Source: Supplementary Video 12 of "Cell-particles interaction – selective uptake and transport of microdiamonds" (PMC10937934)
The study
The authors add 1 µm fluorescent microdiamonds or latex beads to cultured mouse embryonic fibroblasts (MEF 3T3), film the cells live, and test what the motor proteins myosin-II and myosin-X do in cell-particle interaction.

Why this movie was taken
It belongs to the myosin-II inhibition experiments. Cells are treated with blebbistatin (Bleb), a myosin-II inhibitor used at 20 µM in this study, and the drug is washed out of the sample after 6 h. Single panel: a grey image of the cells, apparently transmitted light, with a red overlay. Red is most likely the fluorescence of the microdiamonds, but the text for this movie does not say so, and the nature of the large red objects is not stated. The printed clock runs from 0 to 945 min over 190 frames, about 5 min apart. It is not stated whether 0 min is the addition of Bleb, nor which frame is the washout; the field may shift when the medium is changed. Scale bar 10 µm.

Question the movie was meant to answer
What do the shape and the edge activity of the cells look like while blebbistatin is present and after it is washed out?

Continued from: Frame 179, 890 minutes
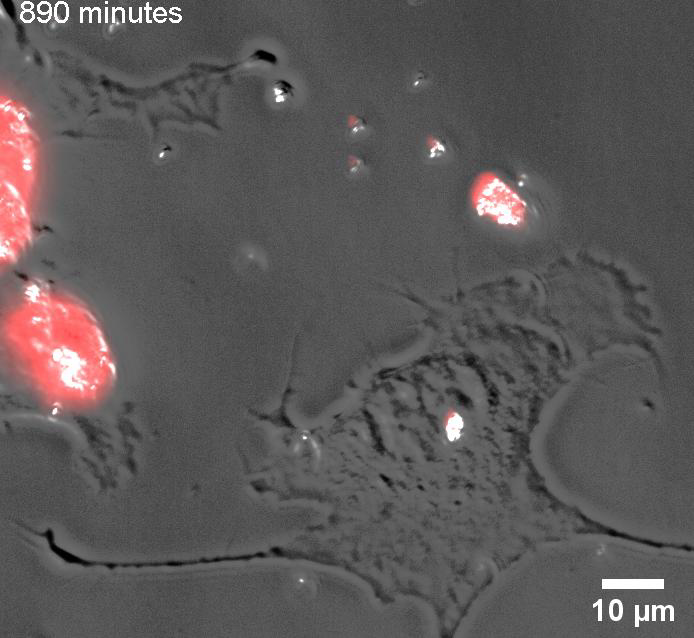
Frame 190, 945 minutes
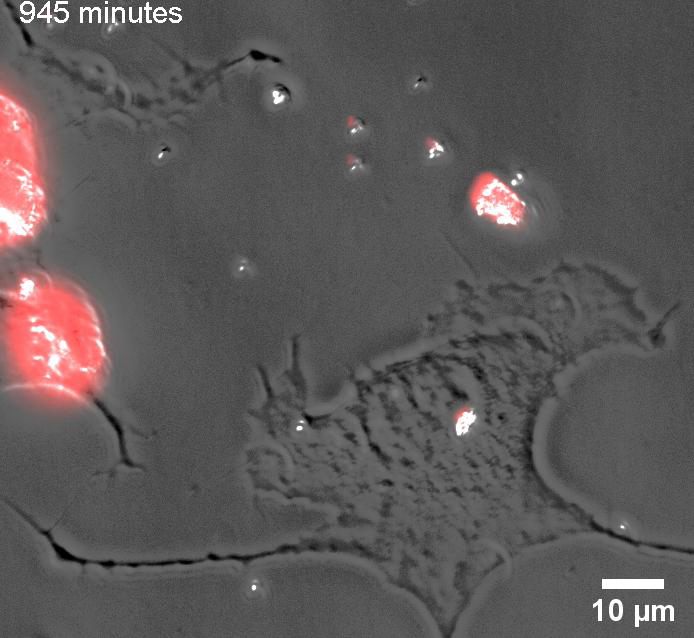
The fibroblast ends the movie as a tensed, anchored cell with locally active edges. Its lobe gains no further ground toward the labelled aggregate and keeps refolding, while its outer corner sharpens by 935 minutes and bears a spike-like process at 945. The burst of actin assembly has therefore probably given way to bracing around an anchored corner. The deep concave arc and long arms hold, as expected with recovered myosin-II. The opposite corner stays active, replacing its thread with two finger-like processes, and the nucleus and carried clump shift little.

Beside it, the neighbouring cell's fan narrows by 910 and becomes a slender, fork-tipped stalk by 945, beneath a smooth concave border. Forked stalks thus also form late, so their shape alone does not diagnose inhibition; the earlier failure to retract them is stronger evidence. The two particle-laden bodies keep a clear gap crossed only by thin strands, as expected of neighbouring cells that touched and separated. Uptake of the carried clump remains unproven.

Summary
Actin assembly pushes the fibroblast's margin outward, while myosin-II normally braces the sheet and pulls in its rear. At 0 min the cell is broad and ruffling. By 135 min its body has moved about 20 µm from anchored forks that stretch instead of retracting. The lamella breaks into strands and loops, yet sheets keep re-forming (195-215 and 275-355 min), so protrusion does not need full contractility. Small particles also travel inward along processes (175-255 min), and from 275 min the cell carries a labelled clump. Between 370 and 380 min the medium is apparently disturbed: a large labelled mass jumps about 19 µm, and the cell's rear tightens. Side branches are lost by 405 min, the long upper tail recoils by 510, and by 530 the cell is a compact polygon with smooth concave edges, as expected if myosin-II bracing returned. It then reshapes more than it migrates. Long arms grow, corners collapse and re-form, and a broad lamella bursts out between 780 and 855 min before stalling. Nearby, two particle-laden bodies, apart at 760, touch from about 805 and part again by 890 min.

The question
Partly answered. During the probable drug period the cell is branched, with unretracted tails, open loops and jagged but active edges (135-355 min; see 255). After probable washout, tails clear and smooth arcs join anchored corners (380-530 min; see 530), while ruffling and spreading continue (760-945 min). Blebbistatin therefore seems to alter how protrusions are braced and retracted more than whether they form. The timing fits: the disturbance falls close to six hours on the clock, and in REF52 fibroblasts contractile structures begin to re-form within minutes of washout (PMC3396643). Three limits remain: drug addition and washout are unmarked, one cell is followed without an untreated control, and ordinary polarity changes or fluid shear could contribute. Long arms and a neighbour's forked stalk late on show that branching alone is not diagnostic.

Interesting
First, particles move inward before contractility recovers. One travels about 13 µm along the lower process between 175 and 215 min while that process lengthens, and the labelled clump moves about 3 µm toward the body by 285 min, then about 8 µm with the cell by 375. Polymerisation-driven actin flow is the likeliest carrier, since blebbistatin barely slows beads on the lamellipodium of Swiss 3T3 cells (PMC5299216); residual myosin-II or another motor could contribute. Attachment is fairly certain, uptake is not. Actin speckle imaging, myosin-X knockdown and confocal imaging with a membrane label would test this.

Second, a tail swells with cytoplasm before recoiling (430-510 min). Rising cortical pressure may load it until adhesions fail; confidence is moderate. Paxillin imaging with traction-force microscopy could show whether adhesion loss precedes recoil.

Third, the labelled mass thrown beside the cell at 380 min later advances behind a lamella (730-760 min), so it is probably a rounded, particle-laden cell that reattached, though its identity before the jump is uncertain. A second loaded body meets it and then separates. Because the two were apart beforehand, division is unlikely. Histone and membrane labels in a wider field would settle this.

